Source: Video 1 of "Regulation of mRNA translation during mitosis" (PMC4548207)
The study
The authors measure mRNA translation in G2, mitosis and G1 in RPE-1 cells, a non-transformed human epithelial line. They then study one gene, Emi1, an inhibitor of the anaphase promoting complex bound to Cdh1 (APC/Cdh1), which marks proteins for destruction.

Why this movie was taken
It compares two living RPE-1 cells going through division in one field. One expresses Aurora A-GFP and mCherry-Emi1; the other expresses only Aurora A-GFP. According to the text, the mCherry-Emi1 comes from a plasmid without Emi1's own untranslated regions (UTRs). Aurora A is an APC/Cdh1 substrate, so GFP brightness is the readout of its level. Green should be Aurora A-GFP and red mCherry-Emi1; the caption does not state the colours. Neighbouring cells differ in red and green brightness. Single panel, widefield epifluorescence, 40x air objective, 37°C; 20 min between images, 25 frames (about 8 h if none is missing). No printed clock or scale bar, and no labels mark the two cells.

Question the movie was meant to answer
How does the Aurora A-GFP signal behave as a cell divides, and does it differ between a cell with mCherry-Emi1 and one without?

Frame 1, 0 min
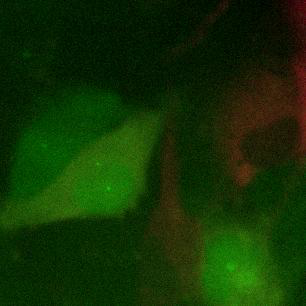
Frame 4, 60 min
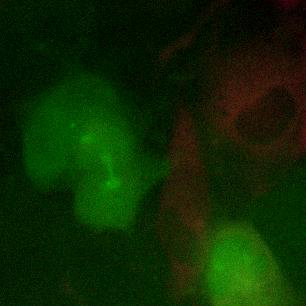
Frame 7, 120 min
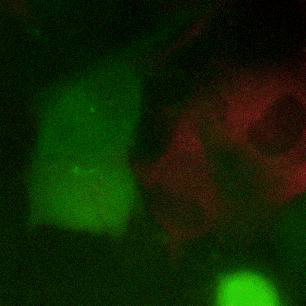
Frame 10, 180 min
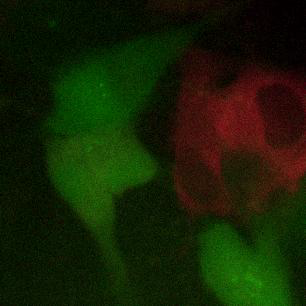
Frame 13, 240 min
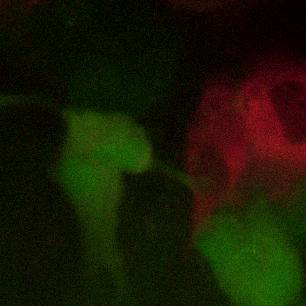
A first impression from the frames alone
Aurora A is spared while visible mCherry-Emi1 is at its lowest. Seen: the GFP-only pair loses most of its Aurora A-GFP within 20 min of the bridge stage. The Emi1 cell passes the same stage at 40-80 min, when its mCherry is at its minimum, yet its daughters keep substantial GFP and are still bright at 180 min. So protection seems to come before the visible return of Emi1. Known: mCherry takes tens of minutes to mature, so new Emi1 is dark at first. Inference: dark, newly made Emi1 or a small residue that survived mitosis may block APC/Cdh1. Alternatively Cdh1 activation is delayed in this cell, or Aurora A is partly destroyed and then remade. The explanation that Emi1 comes back and then protects does not settle which. Overlap with the GFP-only cell until about 180 min limits the GFP reading.

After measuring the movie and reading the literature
A little leftover Emi1 accompanies spared Aurora A
In the one cell with extra Emi1 that could be measured fully, about three quarters of its Aurora A remained after division although only about 14% of its visible Emi1 was left, while the one cell without extra Emi1 lost most of its Aurora A within 20 minutes; the paper already reports and explains this.

The causal question cannot be tested here: nothing in this movie blocks Emi1 synthesis or separates old from new protein. The observation can be tested, and holds in 1 of 1 fully measurable Emi1 cell.

Emi1 holds APC/Cdh1 off in G2 and is destroyed in early mitosis, letting Cdh1 clear Aurora A after anaphase. In the cell making UTR-less mCherry-Emi1, summed red falls to 14% of its starting value at 60 min and then returns. The dim signal is real: well above blank masks and above the GFP-only neighbour, whose bright mitotic GFP does not leak into red. The GFP-only cell (1 of 1) loses about 90% of its Aurora A-GFP in one 20 min interval and is at background by the next; an unfavourable background would make this 63%.

The cells overlap until about 180 min, so I summed both and subtracted a range for the neighbour. The Emi1 cell loses about a quarter of its Aurora A between 40 and 60 min, then plateaus. A deep loss refilled between frames is implausible. A second mCherry cell, cut by the frame edge, agrees qualitatively (2 of 2), with a larger red residue and less certain timing.

The best reading is that a small residue of Emi1, kept up by translation, holds back APC/Cdh1. The first reader's alternative of dark new Emi1 remains open. The red return extrapolates to about anaphase and mCherry matures in about 17 min in yeast, but red neighbours rise about 1.9-fold over the same frames, so this is weak. Also against a simple residue threshold: this cell's 14% lies near the paper's means for repressing UTRs, where Aurora A is mostly lost, and the control and Emi1-UTR error bars overlap in Fig 4F.

The paper already reports this. It says the bulk of Emi1 is degraded yet substrates are spared, and that continued synthesis leaves a small residue that interferes with APC activation. It plots about 0.23 Emi1 and 0.76 Aurora A remaining (Fig 4E,F), and its traces include the same shallow dip (Fig 4A). So its account is residual Emi1, not return followed by protection, and the first reader's puzzle is largely answered. I call the interpretation partly supported: protection does precede visible recovery, but which Emi1 pool acts is unknown. What is left is a technical caveat about mCherry lag, untested. Interest is low.

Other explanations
1. Dark, newly made Emi1 is the main protector (nested in the best explanation). For: mCherry lag; this cell's low visible residue. Against: a visible residue is present throughout, and the red slope is confounded. Not separable; about 25%.
2. Deep Aurora A destruction then resynthesis. For: 20 min gaps. Against: a single loss of about a quarter, then flat; no Emi1 trace in Fig 4A dips below about 0.55. About 3%. A shallow loss and slow remaking is compatible.
3. Cdh1 activation delayed for another reason. For: 1 against 1 cell is not a controlled comparison. Against: no later deep loss by frame 18 (340 min); the paper's UTR swaps with about 10 cells per condition per experiment. About 7%.
4. Overlap mimics sparing. Against: two-cell sum, and daughters stay bright after the GFP-only signal is gone. About 1%.
5. Red residue is bleed-through or background. Rejected.
6. Red residue is inactive (phosphorylated) Emi1 or a stable mCherry fragment. Not tested; about 10%.

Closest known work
PMC4548207 (source, opened) is the nearest: same observation and same explanation. Left as new: only a per-cell time course in one cell and the untested caveat that mCherry may lag behind new Emi1. PMC4716142 (opened): Aurora A-GFP degradation starts about 10 min after anaphase onset and depends on Cdh1; same readout, the passages read do not treat Emi1. PMC5802385 (opened): mCherry maturation 17 +/- 10 min, about 5% dark fraction, in yeast. Abstracts only: PMC2668763 (Plk1 loss prevents efficient Cdh1 dephosphorylation and timely Aurora A destruction), PMC3315497 (active CDK1 stabilises APC-Cdh1 substrates in G1), PMC11579458 (EMI1-APC/C-CDH1 structure).

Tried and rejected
Bleed-through and background as the red residue (rejected). Overlap as the source of green (rejected). Green saturation (none). Mask-size dependence of the red minimum (stable). Extrapolating red return to date new synthesis: weakened, because neighbours also rise. Totals for the second mCherry cell: lower bounds only, edge-cut. Control loss with right-hand background gives 37% left rather than 9%, a biased background but reported. Five searches on Emi1/Cdh1 showed no paper, by title and abstract, separating residual from newly made Emi1 at mitotic exit. Could not be run: translation block, faster tag, finer time steps.

